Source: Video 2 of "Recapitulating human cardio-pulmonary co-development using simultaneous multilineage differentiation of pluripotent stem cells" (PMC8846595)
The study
The authors treat human induced pluripotent stem cells (hiPSCs) with small molecules to make heart and lung progenitors in the same culture, then grow the cells in suspension as 3D micro-tissues (µTs) and examine how the two lineages develop.

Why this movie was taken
It is part of the functional characterisation of the cardiac tissue. A cardiac µT was loaded with 5 µM Cal-520 AM, a calcium indicator dye (green, brighter when calcium rises), and filmed with a GFP filter on an epifluorescence stereomicroscope. Single panel, one µT. The hiPSC line is not stated for this movie; the main line, BU3-NGST, also carries a green NKX2.1-GFP lung reporter, so some steady green could come from that. Verapamil, a calcium channel blocker, was tested in related recordings; the caption mentions no drug here, so this is probably untreated. The methods give 500 frames per second, but playback speed is not stated and no clock or scale bar is visible in the frames supplied.

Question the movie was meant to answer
Does the calcium signal in the cardiac µT change over time, and if so, where and with what pattern?

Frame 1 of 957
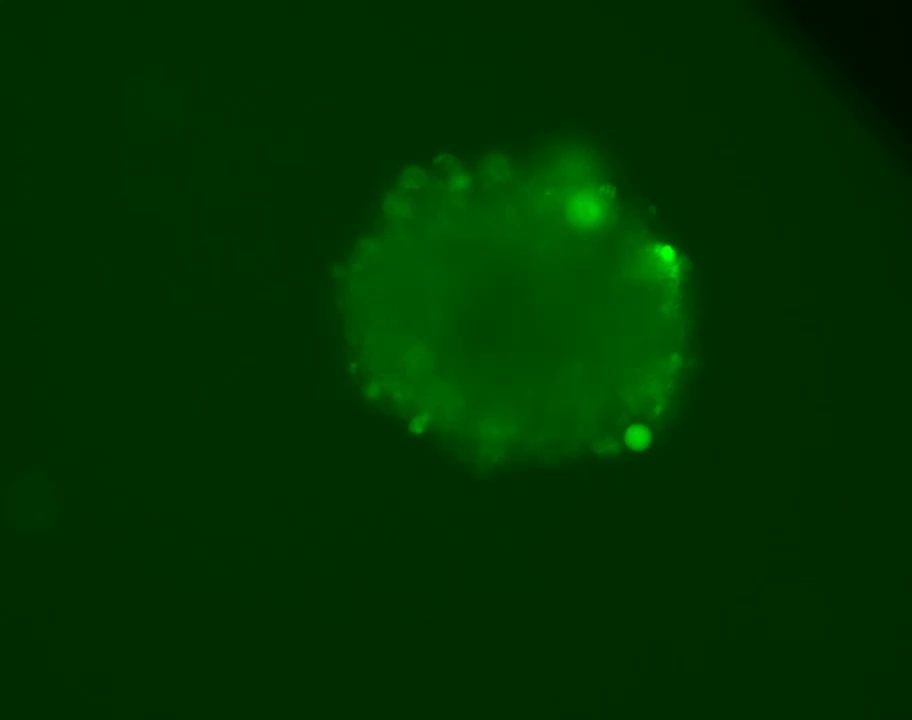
The cardiac micro-tissue is a compact ball of hiPSC-derived cells, probably cardiomyocytes mixed with other cell types, which should be able to beat without nerves. In immature human cardiomyocytes generally, spontaneous depolarisation opens L-type calcium channels; the entering calcium triggers release from the sarcoplasmic reticulum through ryanodine receptors, the myofilaments contract, and SERCA and the sodium-calcium exchanger then clear the calcium. Gap junctions pass the depolarisation from cell to cell, so a coupled tissue should flash almost as one, whereas poorly coupled cells would flicker separately. Cal-520 tests which of these happens here.

In this first frame the bulk of the tissue gives a low, diffuse signal, probably cytosolic calcium near its resting level between beats, though one frame cannot fix the phase. The centre is dimmer than the periphery, perhaps because the dye loads deep cells poorly or because there is a cavity; it need not mean lower calcium. Several rounded cells or blebs stand out brightly along the rim. They may be damaged or loosely attached cells with sustained high calcium, cells that took up more dye, or NKX2.1-GFP-positive cells if this is the reporter line. A steady signal there would argue against cardiac cycling; rhythmic brightening of the dim bulk would support it.

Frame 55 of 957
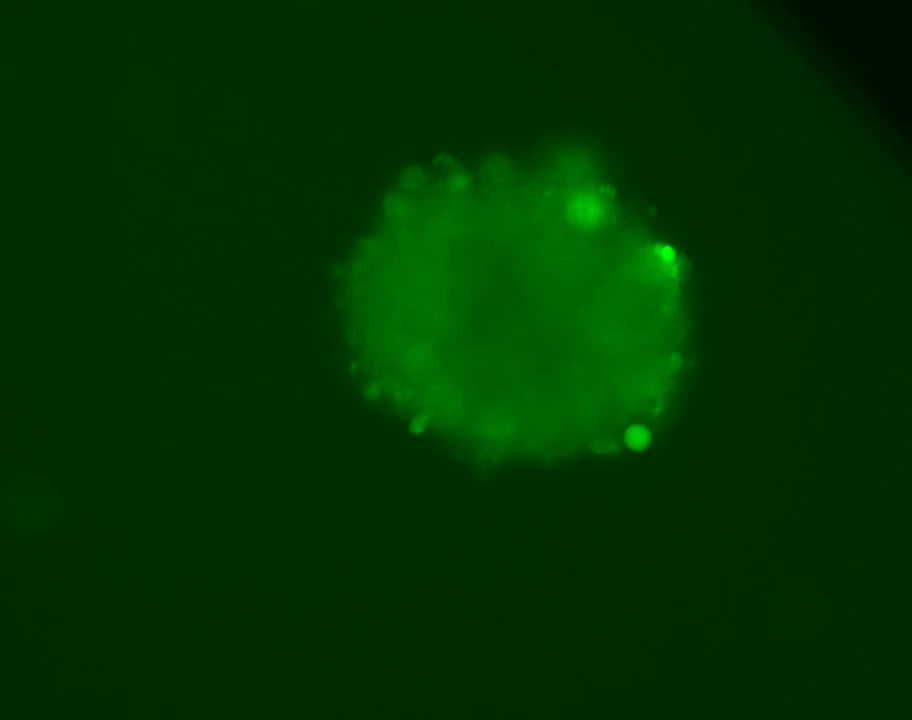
The cardiomyocytes are firing together. The dim bulk of the tissue brightened across its whole width by frame 19, fell almost back to its low level by frame 28, stayed there through frame 46, and is raised again now. Cal-520 is therefore reporting repeated calcium transients separated by a resting interval, although frame 55 alone does not show whether this second one is rising or already decaying. The left, right and lower parts of the tissue brighten in the same frames with no visible front, which fits cells electrically coupled, probably through gap junctions. The return to baseline probably reflects SERCA and sodium-calcium exchange clearing the cytosol.

The tissue also contracts, though weakly. As calcium rises, several rim cells shift by roughly 0.5–1% of the tissue's width, and they slip back as it falls, so the released calcium probably reaches working myofilaments.

The centre brightens too, only less, so its dimness is not simply an inactive or empty core, though out-of-focus light from active cells may contribute. The bright rim cells are moved by the beat but hold nearly steady in signal, so they are probably not part of the beating network.

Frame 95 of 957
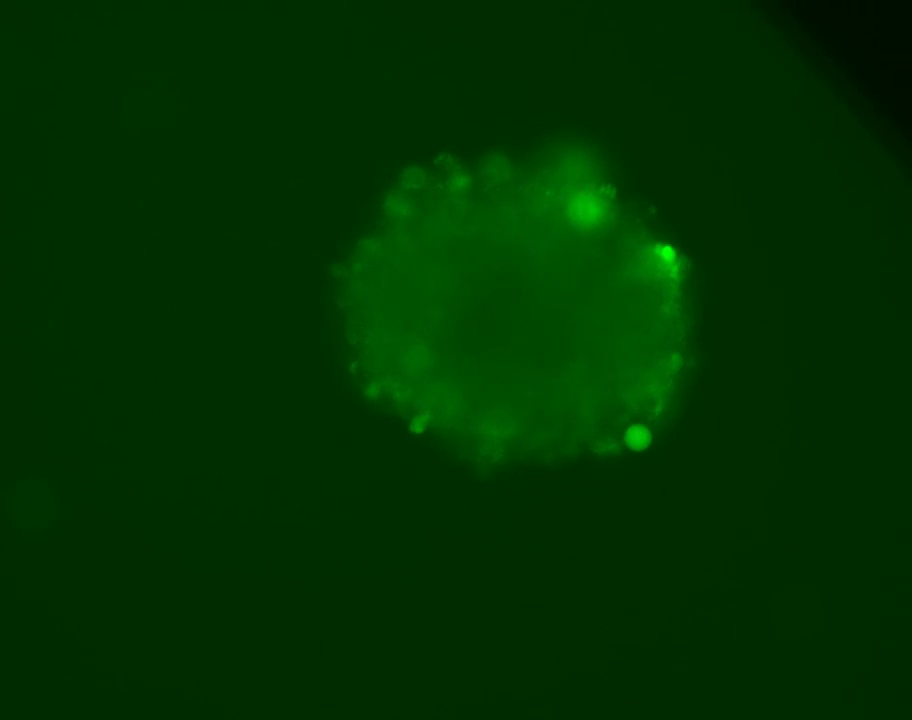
The cardiomyocytes complete their second shared calcium transient and return to rest. Cal-520 signal stays high across the bulk from frame 55 to 62, with its peak near 59, so frame 55 was still on the upstroke. It then drops steeply by frame 68, falls a little further by 75, and stays low through 95. This fast fall with a small tail probably reflects SERCA refilling the sarcoplasmic reticulum while the sodium-calcium exchanger expels calcium, though dye unbinding also shapes the tail.

At frame 55 the half nearest the brightest rim cells and the opposite half have each reached about the same fraction of their rise, a little over half. They then decay together, and the lower part trails by well under one frame. That is what well-coupled cells should do, and any activation front crosses the tissue too fast to resolve here.

The rim cells again barely change in signal, supporting their exclusion from the network. Two transients cannot yet show whether the rhythm is regular.

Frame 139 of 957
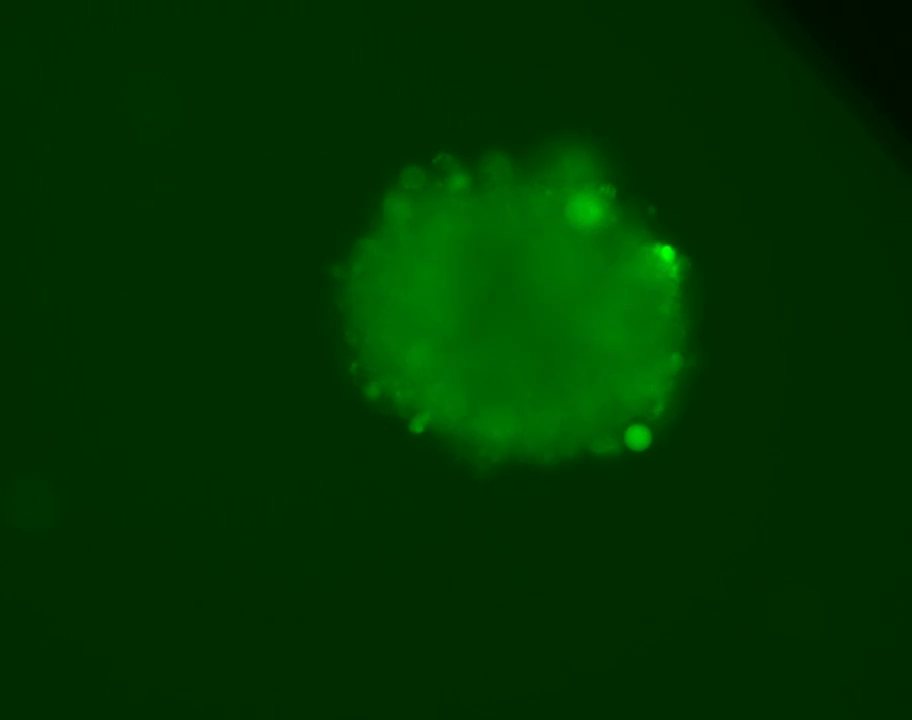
The cardiomyocytes complete a third shared calcium transient and enter a fourth, so the tissue looks like a pacemaking syncytium rather than a set of cells flickering separately. Cal-520 signal is low at frame 95, high across the bulk at 102 and almost back to rest by 110. It stays low through 132 and is raised again at 139. All four transients fit one interval of about 40 frames, supporting a steady rhythm. Automaticity in immature cardiomyocytes could set this pace, probably through HCN current and spontaneous calcium release, but calcium imaging alone cannot identify the source.

Both sides are already raised in the first bright frame of each new transient, as tight coupling predicts.

A small patch beside the large rim cell breaks the pattern. It brightens with the shared beat and starts to fall, then climbs again from about frame 103 to 111 while the bulk is clearing, and is back to rest near 131. Slow clearance could not make it climb, so a cell there probably releases calcium a second time, without visibly exciting the bulk. The brightest rim cells remain steady.

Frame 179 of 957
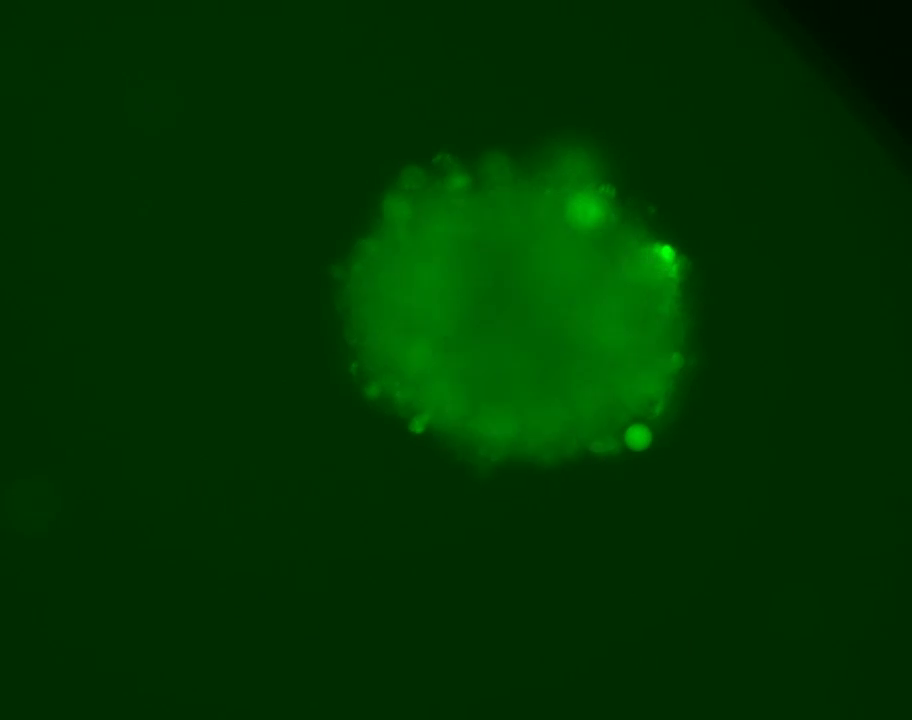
The cardiomyocytes finish their fourth shared calcium transient, rest, and fire a fifth about 40 frames after the fourth, so the steady pacing holds. Cal-520 signal has mostly fallen by frame 146, reaches its low level around 152, stays there through 172, and is high again across the bulk at 179. The fifth transient looks about as strong as the fourth and the resting level has not visibly crept up, so calcium removal and store refilling probably keep pace with each beat.

At 146 the side near the brightest rim cells and the opposite side have fallen to the same fraction of their peaks, so no lag across the tissue appears.

The rim cells move with each beat, by up to about 1% of the tissue's width. The shift peaks about two frames after calcium does and tends to finish returning after calcium is mostly down. That order fits calcium binding troponin before the myofilaments pull. Contraction is therefore present but small, as expected of immature cardiomyocytes, and these frames do not measure its force.

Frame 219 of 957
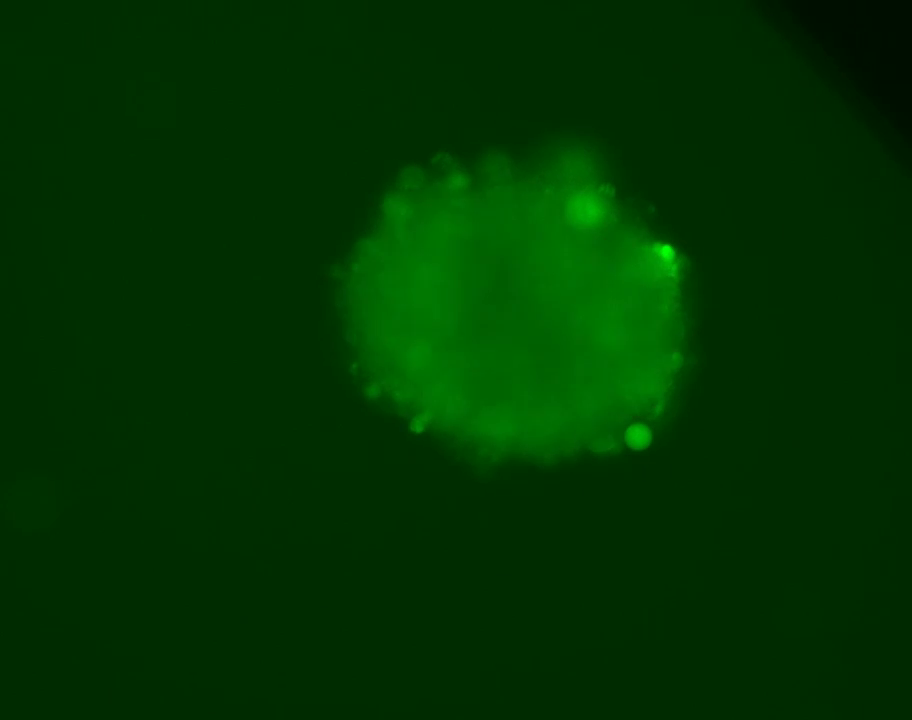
The cardiomyocytes clear their fifth shared calcium transient, rest, and fire a sixth, again about 40 frames after the last. Cal-520 signal has fallen partway by frame 186, is close to rest by 192 and stays low through 212, then is high across the bulk at 219. The upstroke therefore fits within one gap of about seven frames, while decay takes roughly twice as long. That asymmetry fits a regenerative release, with calcium entry probably triggering ryanodine receptors, followed by slower pumping by SERCA and the sodium-calcium exchanger. In hiPSC-derived cardiomyocytes generally, blocking L-type channels abolishes such transients, and ryanodine or SERCA block shrinks them (PMC3069979).

At 186 the two sides have again fallen by the same fraction, so the halves stay in step through decay as well as upstroke.

Forty frames at 500 per second would mean 12.5 beats per second, whereas other hiPSC cardiac spheroids beat at about 1–2 per second (PMC7033479). These frames therefore probably do not preserve that acquisition rate. The rhythm looks regular, but its absolute rate remains unknown.

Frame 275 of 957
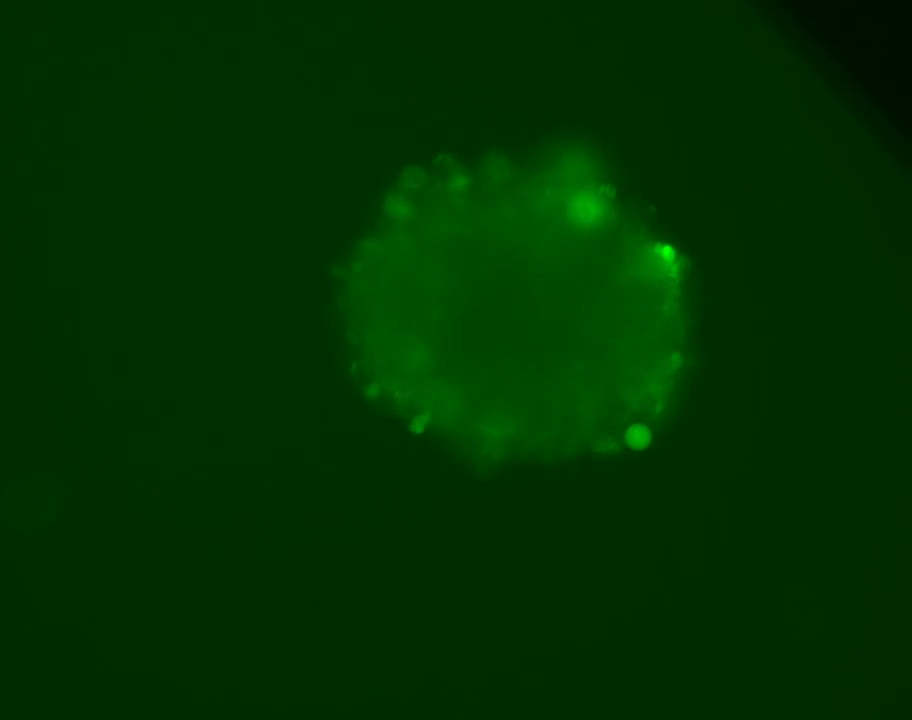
The cardiomyocytes recover from their sixth shared calcium transient, then fire a seventh and clear most of it. Cal-520 signal is close to rest by frame 233, stays low through 254, and rises across the bulk by 259, extending the rhythm of about 40 frames. It then falls in steps through 265 and 270 to near rest at 275. A rise over about six frames and a fall over about twelve again suit rapid, coordinated release followed by slower removal, probably by SERCA and sodium-calcium exchange.

Frame 259 is dimmer than 219, but this need not mean a smaller calcium release, because the peak comes slightly later.

A glow beside the brightest rim cells is present throughout, at rest as well as after each beat, and is probably mostly light spreading from those cells. Just inward of it, the tissue comes back to rest a few frames later than its neighbours after the sixth beat, still slightly raised near 231. That favours slow local clearance, perhaps in less mature or stressed cells, over a separate release.

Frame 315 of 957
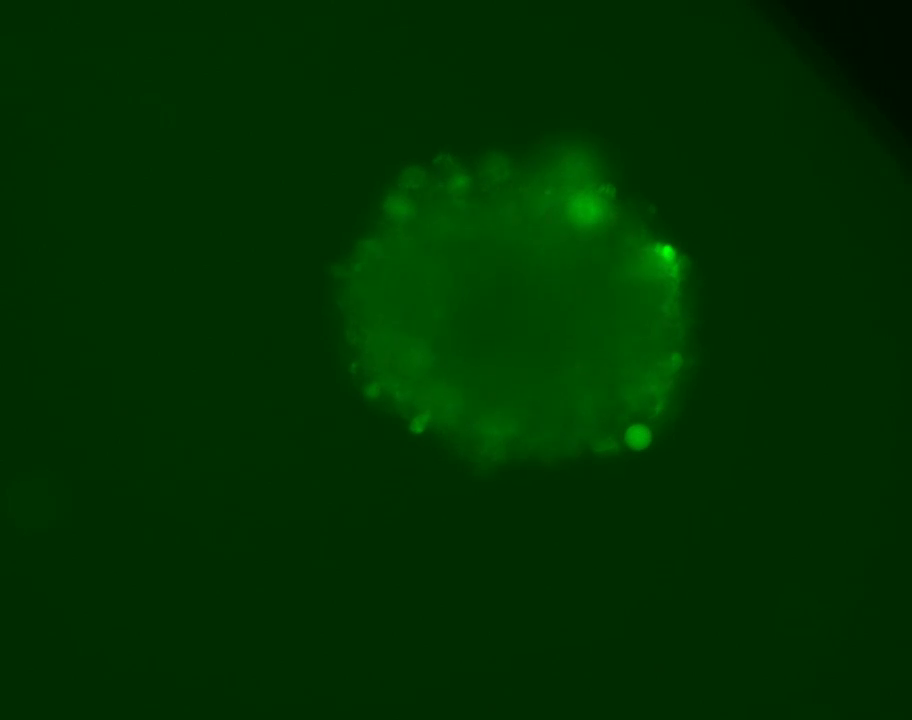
The cardiomyocytes rest, fire an eighth shared calcium transient and clear most of it. Cal-520 signal stays low from frame 282 to 295, is high on both sides and along the lower tissue at 302, and is nearly back to rest by 308. The onset still fits an interval of about 40 frames, so the pacemaker activity and the coupling between cells seem stable.

This whole transient, apart from a faint tail, fits within about 13 frames, leaving well over half of each cycle at rest. SERCA may dominate the main fall, with slower extrusion and dye unbinding shaping the tail.

The glow beside the brightest rim cells follows the same fall as its neighbours and keeps a constant excess over them through rest. It therefore gives no sign of a local calcium event here and is probably light spreading from those cells. The rounded rim cells do not cycle.

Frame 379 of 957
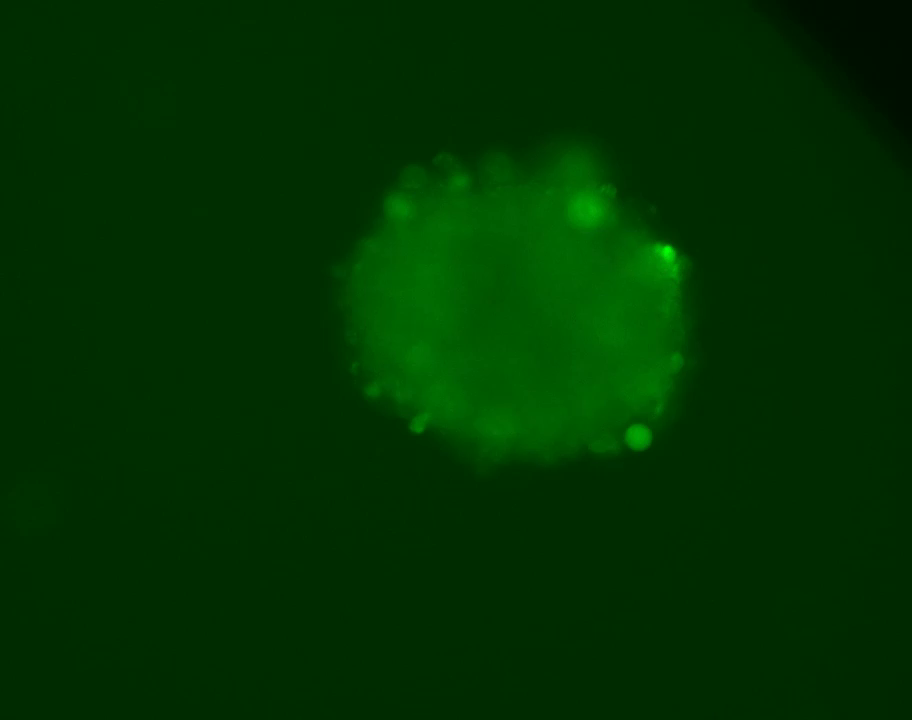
The cardiomyocytes fire and clear a ninth shared calcium transient, rest, then start a tenth. Cal-520 signal is raised across the bulk at frame 337, climbs further by 342, has mostly fallen by 347, is near rest by 353 and stays low through 374 before rising again at 379. From the seventh onset (254–259) to the tenth (374–379), three beats span about 120 frames, so pacing averages close to 40 frames per beat.

The left, right and lower parts rise together at 337, with calcium still building afterward. Frame 379 resembles 337, so it is probably also an upstroke rather than a weaker beat. At 347 both sides have fallen by the same fraction.

One rim cell across the tissue from the brightest ones now stands out more. After the ninth beat it does not settle back to its old level, while its neighbours keep slowly fading. Its calcium may be rising on its own, perhaps in a stressed cell, though a change in its position or focus could look the same. The glow beside the brightest rim cells shows no separate event.

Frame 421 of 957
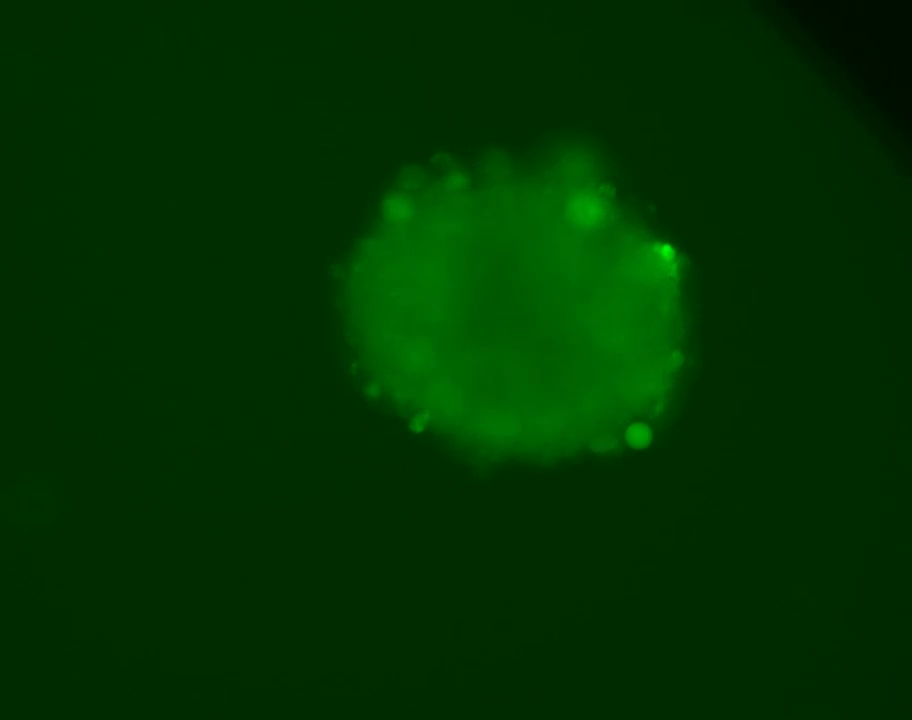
The cardiomyocytes clear their tenth shared calcium transient, rest, and fire an eleventh, with onset between frames 414 and 421, still about 40 frames after the last. Cal-520 signal has fallen well by 386, is near rest by 393 and stays low through 414. The left, right and lower parts then brighten together at 421, so pacing and coupling look unchanged. Frame 421 is brighter than 379 probably because it catches the transient closer to its peak, not because the cells released more calcium.

A small group just inward of the brightest rim cells clears more slowly after the tenth beat. It stays above its surroundings around 385–393 and is level by about 397, falling all the way without a second rise. Slow calcium removal explains that better than a separate release. The steady glow next to the bright cells then holds unchanged through 414.

The rim cell across the tissue steps up again after the tenth beat and stays brighter through rest, about 10% above its level before the ninth beat. Because the other rim cells are fading, this is a change in that cell itself, either more calcium or a shift into focus.

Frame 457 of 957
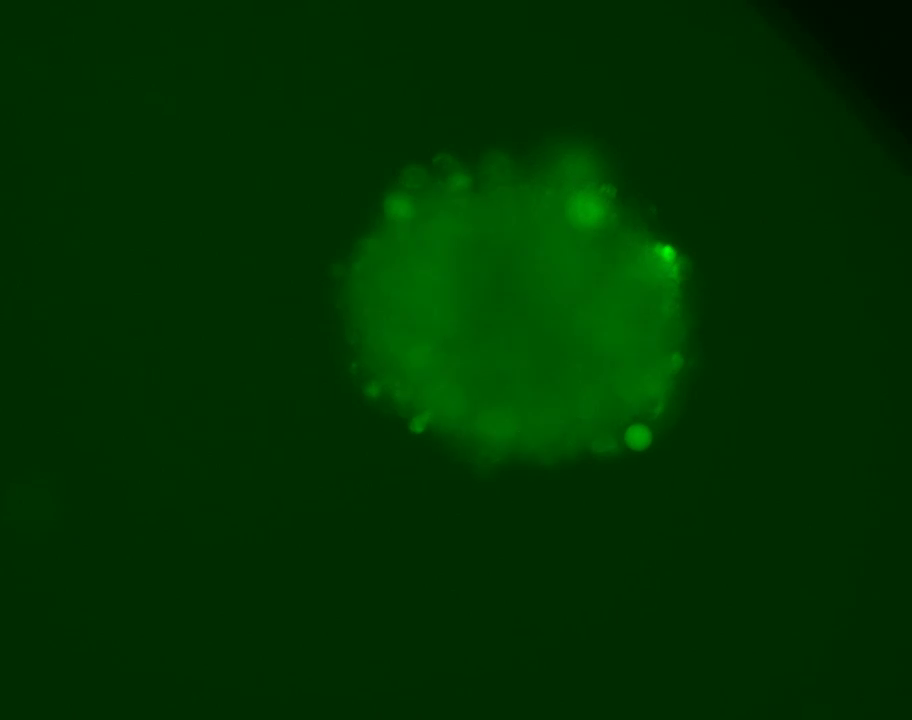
The cardiomyocytes clear their eleventh shared calcium transient, rest, and start a twelfth. Cal-520 signal falls steeply between frames 421 and 427, is near rest by 433 and stays low through 451, then rises on the left, right and lower sides together at 457. From the seventh onset (254–259) to the twelfth (451–457), five beats span about 200 frames, so pacing still averages roughly 40 frames per beat. Frame 457 is dimmer than 421, probably because it catches the upstroke before the peak, as at 379, rather than a weaker release.

The glow beside the brightest rim cells persists from 427 through 451, across the whole rest, and keeps a constant excess over the tissue around it. It neither flares nor fades on its own, so it probably comes from light spreading out of the bright cells rather than from calcium staying high in their neighbours. The rim cell that brightened across the tissue holds its new level, and the other rounded rim cells do not cycle.

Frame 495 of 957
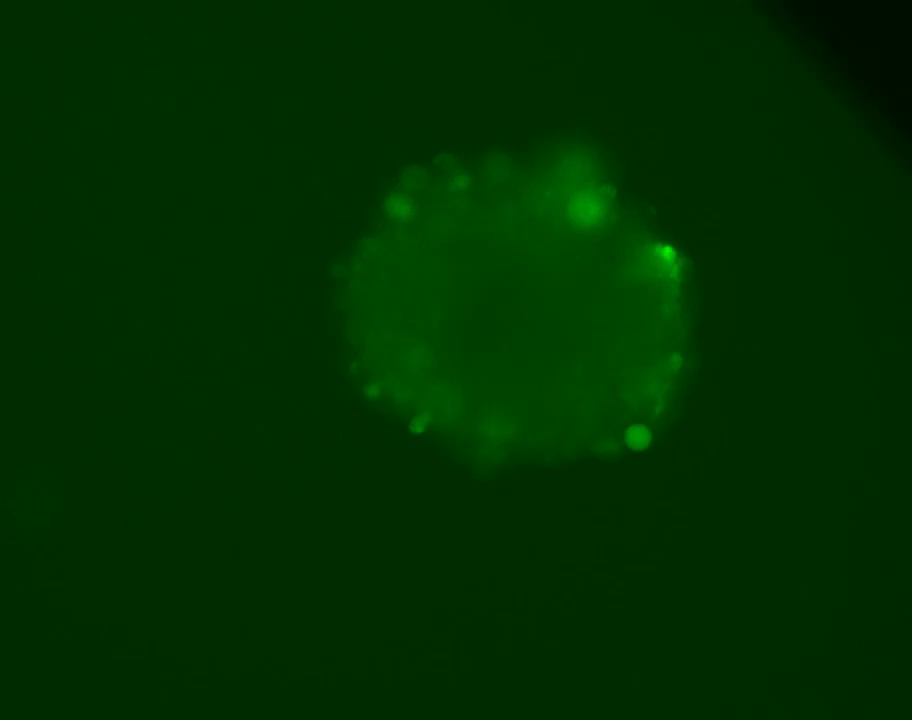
The cardiomyocytes clear their twelfth shared calcium transient and rest, with the thirteenth beat due but not yet begun. Cal-520 signal has already fallen partway by frame 463, is near rest by 470 and stays low through 495, on all sides together. Frame 457 caught the upstroke and the peak lies near 459. Rest still holds 38 or more frames after the signal was first seen raised, which remains compatible with pacing of about 40 frames per beat.

A single patch on the rim of the half opposite the brightest rim cells does not clear with the rest. It brightens with the shared beat, then stays high from about 463 to 475 while its neighbours fall, and reaches rest only near 490. Its calcium sags slowly and never climbs again, so prolonged release or slow removal in one or a few cells fits best. The tissue beside it does not respond, which suggests a local effect within cells that otherwise follow the beat. The glow beside the brightest rim cells shows no change of its own.

